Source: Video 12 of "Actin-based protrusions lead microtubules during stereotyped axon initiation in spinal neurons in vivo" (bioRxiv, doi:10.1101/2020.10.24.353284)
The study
The authors sparsely label single cells in the spinal cord of living zebrafish embryos and film newborn neurons from about 16 hours post fertilisation, to ask what sets the place where the axon forms.

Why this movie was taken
It belongs to the tests of external cues, here laminin, a protein of the basal lamina around the neural tube. The embryo is a Sly-/- (lamC1) mutant, which lacks detectable laminin in the basal lamina at this stage. A neuron carries a membrane marker (grey) and a centrosome marker (green; a fluorescent centrin, exact version not stated). Single panel: a transverse-view reconstruction from a confocal time lapse. Open arrows mark the centrosome, closed arrows the axon tip, and an asterisk the site of axon initiation. The printed clock runs from -80 to 100 min, relative to a zero chosen by the authors; frames are probably about 20 min apart (inferred). Scale bar 10 µm. Which image sides are dorsal and basal is not labelled.

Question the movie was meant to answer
In an embryo without laminin, where on the cell body does the axon arise, and where is the centrosome relative to that site over time?

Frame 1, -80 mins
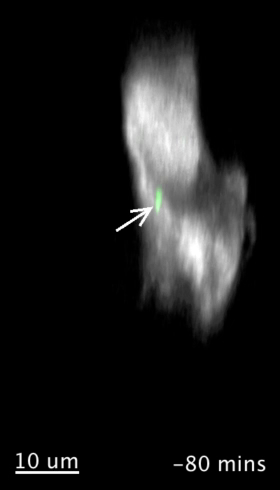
A newborn spinal neuron in a living zebrafish embryo is approaching the point where it must choose one place on its surface to build an axon. Normally such a neuron sits in the neural tube wall, its basal side facing a lamina rich in laminin. Growth cones can bind laminin through receptors such as integrins, which link it to the actin and microtubules that drive outgrowth. In zebrafish retinal ganglion cells, laminin contact helps decide where the axon emerges. The centrosome, a microtubule-organising centre, has been proposed as an internal cue, although its position may follow polarity rather than set it. This lamC1 mutant lacks the laminin γ1 chain and detectable basal laminin, so the movie asks whether the axon site and centrosome position still become organised without that cue.

Eighty minutes before the authors' zero, no axon can be recognised and neither its tip nor its origin is marked. The membrane label outlines a bulky upper body joined to an irregular lower region, possibly including a second labelled cell. The centrin-marked centrosome lies near one flank, at the junction between them. Its elongated shape probably reflects poor depth resolution, and without labelled axes I cannot call that flank apical or basal.

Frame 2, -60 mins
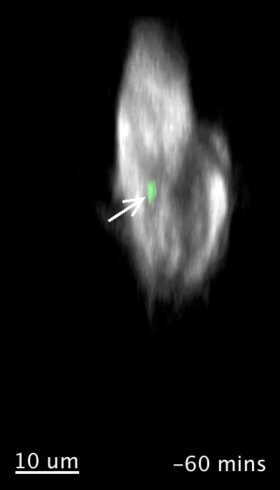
The neuron is still reshaping its cell body and has not committed to an axon: over these 20 minutes its outline changes, but the authors mark no axon tip or origin. Its top and bottom both shift by about 3 µm the same way, so its overall length is unchanged and that part is drift. The true remodelling is in the side lobe, which rises about 4 µm farther along the upper body and rounds up, with a bright rim around a darker interior that could be the nucleus, which a membrane marker leaves dim, or a neighbouring labelled cell. Such remodelling probably reflects actomyosin contraction and changing contacts with neighbours.

Faint membrane wisps now extend from the flank nearest the centrosome, and a thin spike from the lower end. They may be short exploratory, actin-based protrusions, which would mean that protrusion does not require laminin, but they are too dim to call axon precursors.

The centrosome stays near the junction of the two regions, on the same side of the cell. Its slight displacement is comparable to the drift of the whole cell, so it shows no clear relocation.

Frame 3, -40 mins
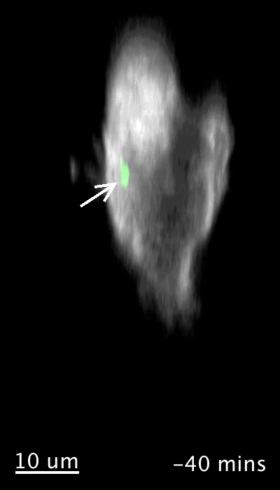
The neuron still has no marked axon, but its centrosome now lies closer to the flank where fine protrusions are appearing. The cell drifts toward that side by about 2 µm while the centrosome shifts roughly twice as far, narrowing its gap to the membrane from about 4–5 to 3 µm. This is a modest move, and cell reshaping could account for part of it. Dynein pulling on microtubules anchored at the cortex is one possible cause.

Just outside this flank, faint membrane wisps persist at a slightly different level, and a separate speck lies about 5 µm away. The speck could be the end of a process too thin to resolve, or debris. Protrusive activity near the centrosome thus continues without detectable laminin, though neither can yet be said to lead.

Elsewhere the lower spike has given way to a broader, frayed end, and a deeper cleft separates the upper body from the dim-centred lobe, making a second labelled cell more plausible.

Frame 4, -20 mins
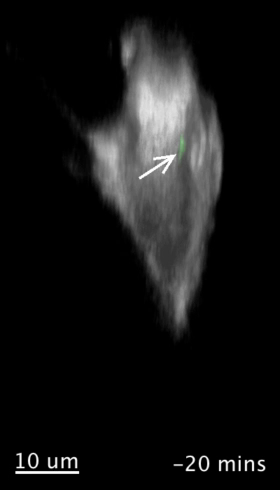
The neuron has pushed out a shoulder on the flank where wisps had been appearing, yet its centrosome has moved away from it. The shoulder bulges about 2–3 µm beyond the old outline, and a very faint, broken thread runs outward from its tip for more than 10 µm; a small separate lobe also projects near the top of the same side. The thread may be a filopodium-like protrusion. Spinal neurons in lamC1 mutants do still protrude, though their basal protrusions are shorter than normal (PMC6584357). It could equally be the remnant of an apical process being withdrawn, which newborn spinal neurons usually detach before making an axon (PMC6584357). The authors mark no axon tip or origin here.

The centrosome now lies roughly 9–10 µm farther across the cell, well beyond the upper body's 2–3 µm shift the same way, and about 15 µm from the shoulder tip. The approach suggested at -40 min was therefore not sustained. Retinal neurons deprived of laminin α1 also show centrosomes wandering through the cell body (PMC3087191), but with 20 min between frames and perhaps two labelled cells, I cannot exclude rotation of the cell or a different centrosome.

Meanwhile the cleft has largely closed and the frayed lower end has tapered to a point, so remodelling continues throughout the cell.

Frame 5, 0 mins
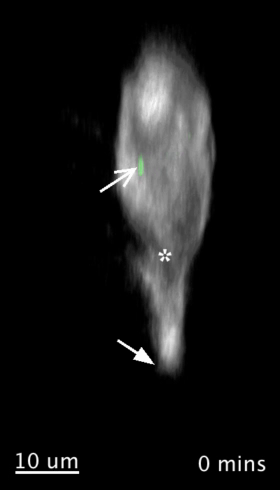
The neuron has now begun its axon at the lower pole, so a single outgrowth site can emerge even without detectable laminin. The authors, who describe this axon as growing ventrally, mark its origin where the cell body narrows and its tip about 18 µm below. The origin lies near the middle of the body's width rather than at one side. The lower end advanced only about 6 µm in this interval, and the top of the cell drifted some 2.5 µm the same way, so true elongation is nearer 3–4 µm. Most of the marked length is therefore the earlier taper drawn into a process, probably by actin-driven protrusion at the tip. The bright end may be an early growth cone, while frayed membrane still fringes one side of the new base.

The flank shoulder has been withdrawn, leaving only faint specks of its thread. Such transient pre-axonal protrusions also come and go in the study's example of stereotyped axon initiation, so they need not reflect missing laminin.

The centrosome returns about 7 µm toward that flank and sits roughly 15 µm from the axon origin, so it is not at the base as outgrowth starts. In the study's main centrosome example it lies even farther away, about 19 µm. A very faint centrin speck near its previous position could be noise or a second cell's centrosome, so this apparent return needs caution.

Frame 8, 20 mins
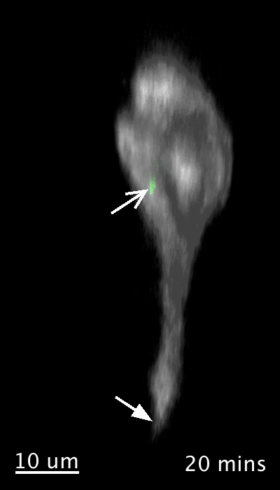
The neuron has moved from initiating its axon to extending it. The tip advances about 9–10 µm in 20 minutes with little drift of the cell, faster than the lower end moved in the previous interval, so detectable laminin is not needed for this early growth. The study's comparison neuron in Video 06, not described as mutant, extends by a similar amount in its first 15 minutes. The shaft is narrowing behind the tip, from about 9 to 5 µm wide near its base, and the frayed membrane beside it is gone. Microtubules bundling inside the shaft, as protrusion quiets along its sides, would explain this consolidation. The swelling behind a tapered leading end is probably a growth cone.

The centrosome shifts about 3.5 µm, mostly toward the axon, and now lies roughly 11 µm from where the origin was marked, compared with 15 µm before. It therefore approaches only after outgrowth has begun, although about 1 µm is drift and body reshaping may add more. The comparison neuron's centrosome makes a similar approach, from about 19 to 12 µm, so this step does not set the mutant apart. The second faint centrin speck is no longer visible, so it offers little support for another centrosome. Bright membrane inside the body could be internal membranes or an overlapping cell.

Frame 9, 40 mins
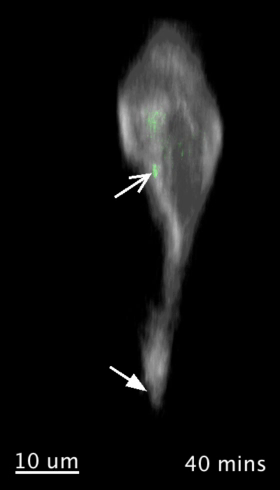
The axon has paused after its rapid extension and is consolidating its shaft. The marked tip lies about 4–5 µm farther back toward the body, but the centrosome and top of the cell have shifted roughly 2.5–3.5 µm the same way. Most of this is therefore drift, with at most a small true retraction. The shaft has thinned to about 2–3 µm behind a wider, ragged terminal swelling, which strengthens its reading as a growth cone. Bundled microtubules probably hold the shaft while actin turnover at the tip no longer yields net advance. Loss of laminin α1 slows axons in the zebrafish midbrain (PMC2278142), but one pause cannot be blamed on missing laminin: the Video 06 comparison axon also spends an interval with almost no advance.

The marked centrosome keeps its place on the same flank of the body, about as far from the axon base as before, so its approach has not continued. A second patch of centrin signal now appears about 8 µm above it, more spread out but with as much total signal, and with scattered specks nearby. It could be the true centrosome blurred by movement or depth, an overlapping cell's centrosome, or non-centrosomal centrin, so the identity of the marked spot is uncertain here.

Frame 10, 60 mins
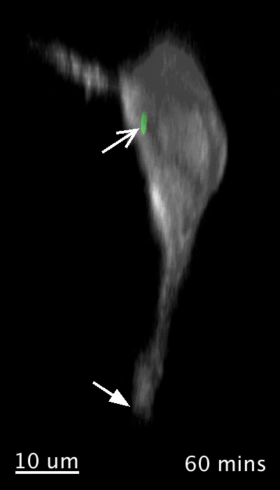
The neuron now seems to have a second process while its axon holds. A ragged, dim-based extension about 15 µm long leaves the upper end of the flank, roughly at right angles to the axon. It may be a new secondary neurite or long filopodium, though the faint gap at its base leaves a neighbouring cell's process possible. A very similar thin-based process extends from the flank opposite the axon's side in the Video 06 comparison neuron, so having one does not by itself point to missing laminin.

The marked axon tip moves about 3.5 µm, but the membrane at its end moves only about 2 µm, close to the drift of the whole cell, and the axon's length from the narrowing of the body stays near 27 µm. There is thus no clear net growth. The terminal swelling shortens and narrows, leaving a longer stretch of thin shaft, which fits continued consolidation behind a less expanded growth cone.

The centrosome lies about 7–8 µm higher, against the cell's drift, and is now about 20 µm from the axon base and nearer the new process. However, it sits close to the extra centrin patch seen at 40 min, so this jump could be a switch between two signals rather than movement. If it is the neuron's own centrosome, the axon is being maintained without it nearby.

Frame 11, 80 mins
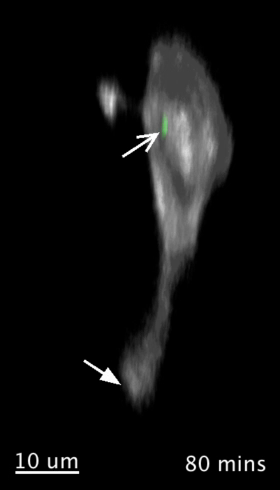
The neuron appears to be withdrawing its second process while keeping its axon, so the original outgrowth site remains the stable one without detectable laminin. The far end of the upper extension comes in by about 10–13 µm, but the flank has itself receded some 4 µm, so the process has shortened by about half, from roughly 15 to 7–8 µm. What is left is a short, bright clump joined to the flank by a very faint bridge. That bridge favours a transient process of this cell over a neighbour's, and actin disassembly with myosin-driven contraction could collapse it.

The axon makes no net advance: its end lies about 2–3.5 µm farther back with almost no matching drift of the cell top. Its terminal swelling has widened from about 4 to 6 µm, as expected if the growth cone is re-expanding sideways, perhaps exploring.

The centrosome shifts about 3 µm inward, nearly matching the flank beside it as the body narrows. It stays roughly 20 µm from the axon base, so its high position is sustained, although this cannot settle whether the earlier jump was a signal switch. The bright internal membrane beside it could be Golgi or a membrane fold.

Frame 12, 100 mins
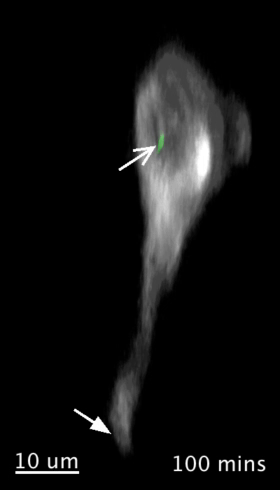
The neuron has resumed extending its axon and has lost the second process, leaving the original site as its only clear axon without detectable laminin. The tip advances about 7–8 µm while the top of the cell drifts only 1–1.5 µm the same way, so 6 µm or so is real lengthening. The taper of the lower body reaches only about 3 µm farther down, partly through drift, so most of the gain, some 4–5 µm, is in the axon itself. The terminal swelling narrows, as expected when a growth cone moves forward again. The stall since 40 min was thus a pause.

A dim lobe now bulges from the opposite flank, either a new short protrusion or an overlapping neighbour. The bright internal patch beside it could be Golgi or folded membrane.

The centrosome shifts about 3 µm axonward, partly drift, and remains about 18–21 µm from the axon base, depending on where the base is drawn. In this one cell, it was not at the base when outgrowth began, and extension continued with the marked signal distant. The authors describe the axon as ventral, but without a marked basal surface I cannot say whether the site is basal.

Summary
A newborn neuron must turn one of several protrusive sites into an axon, using actin-driven protrusion and, probably, microtubules that stabilise the chosen process. Basal laminin normally offers a positional cue, but is undetectable in this lamC1 mutant.

From -80 to -20 min the neuron remodelled its body, perhaps overlapped by a second labelled cell. Faint protrusions appeared on the flank near the centrosome from -60 min, and a shoulder with a long faint thread formed there at -20 min, but no axon followed. By 0 min that shoulder had gone and the tapered lower pole had become the axon, which the authors describe as ventral. The axon extended by 9–10 µm by 20 min, paused from 40 to 80 min, then lengthened by roughly 6 µm by 100 min. A second process seen at 60 min had halved by 80 min and was gone by 100 min. The marked centrosome signal stayed in the body, but changed position repeatedly. Detectable laminin was therefore not needed here for initiation, early extension or keeping a single clear axon.

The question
The movie answers partly. The axon arose from the lower pole, near the middle of the body's width (0 min), rather than from the flank beside the centrosome. The centrosome lay near that flank from -80 to -40 min, and was about 15 µm from the marked origin at 0 min. It came within about 11 µm at 20 min, then lay about 18–21 µm from the axon base from 60 to 100 min. It was thus never seen at the base, though frames 20 min apart could miss a brief visit. The Video 06 comparison neuron, not described as mutant, behaves alike: its centrosome is about 19 µm from the origin at 0 min and 12 µm at 15 min. Distance from the base is therefore not unusual in this mutant. The jump at -20 min could involve another centrosome, and that at 60 min a switch to the second centrin patch seen at 40 min. The basal surface is not marked, so this one cell cannot show whether the site is misplaced mediolaterally or whether laminin loss caused it.

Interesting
1. The flank nearest the centrosome's usual position repeatedly protruded (-60 to -20 min, again at 60 min) without making an axon. Transient protrusions away from the axon site also occur in the Video 02 neuron, and a similar long process in Video 06, so this probably reflects normal pre-axonal activity or an apical process rather than a failure for want of laminin. Retinal neurons without laminin α1 do pass through a multipolar phase with wandering centrosomes (PMC3087191). Counting such protrusions in mutants and siblings, with the basal and apical surfaces labelled, would separate these. Confidence is moderate.

2. The second process was seen during the axon's pause and was gone when growth resumed. The two might compete for membrane or cytoskeleton, but the pause was already visible at 40 min before the process appeared, and in Video 06 the axon advanced while a similar process lengthened. Chance timing is at least as likely, and confidence in competition is very low. Faster imaging of many cells, and laser removal of the second process, could distinguish these.

3. The axon seemed to form partly by drawing out an already tapered pole (-20 to 20 min), rather than sprouting thinly from a rounded body. The Video 02 axon likewise grows from a pointed corner present beforehand, so body shape may help place the axon with or without laminin. Confidence is moderate, limited by possible overlap. Imaging F-actin and myosin in singly labelled cells, then locally inhibiting myosin, would test this.

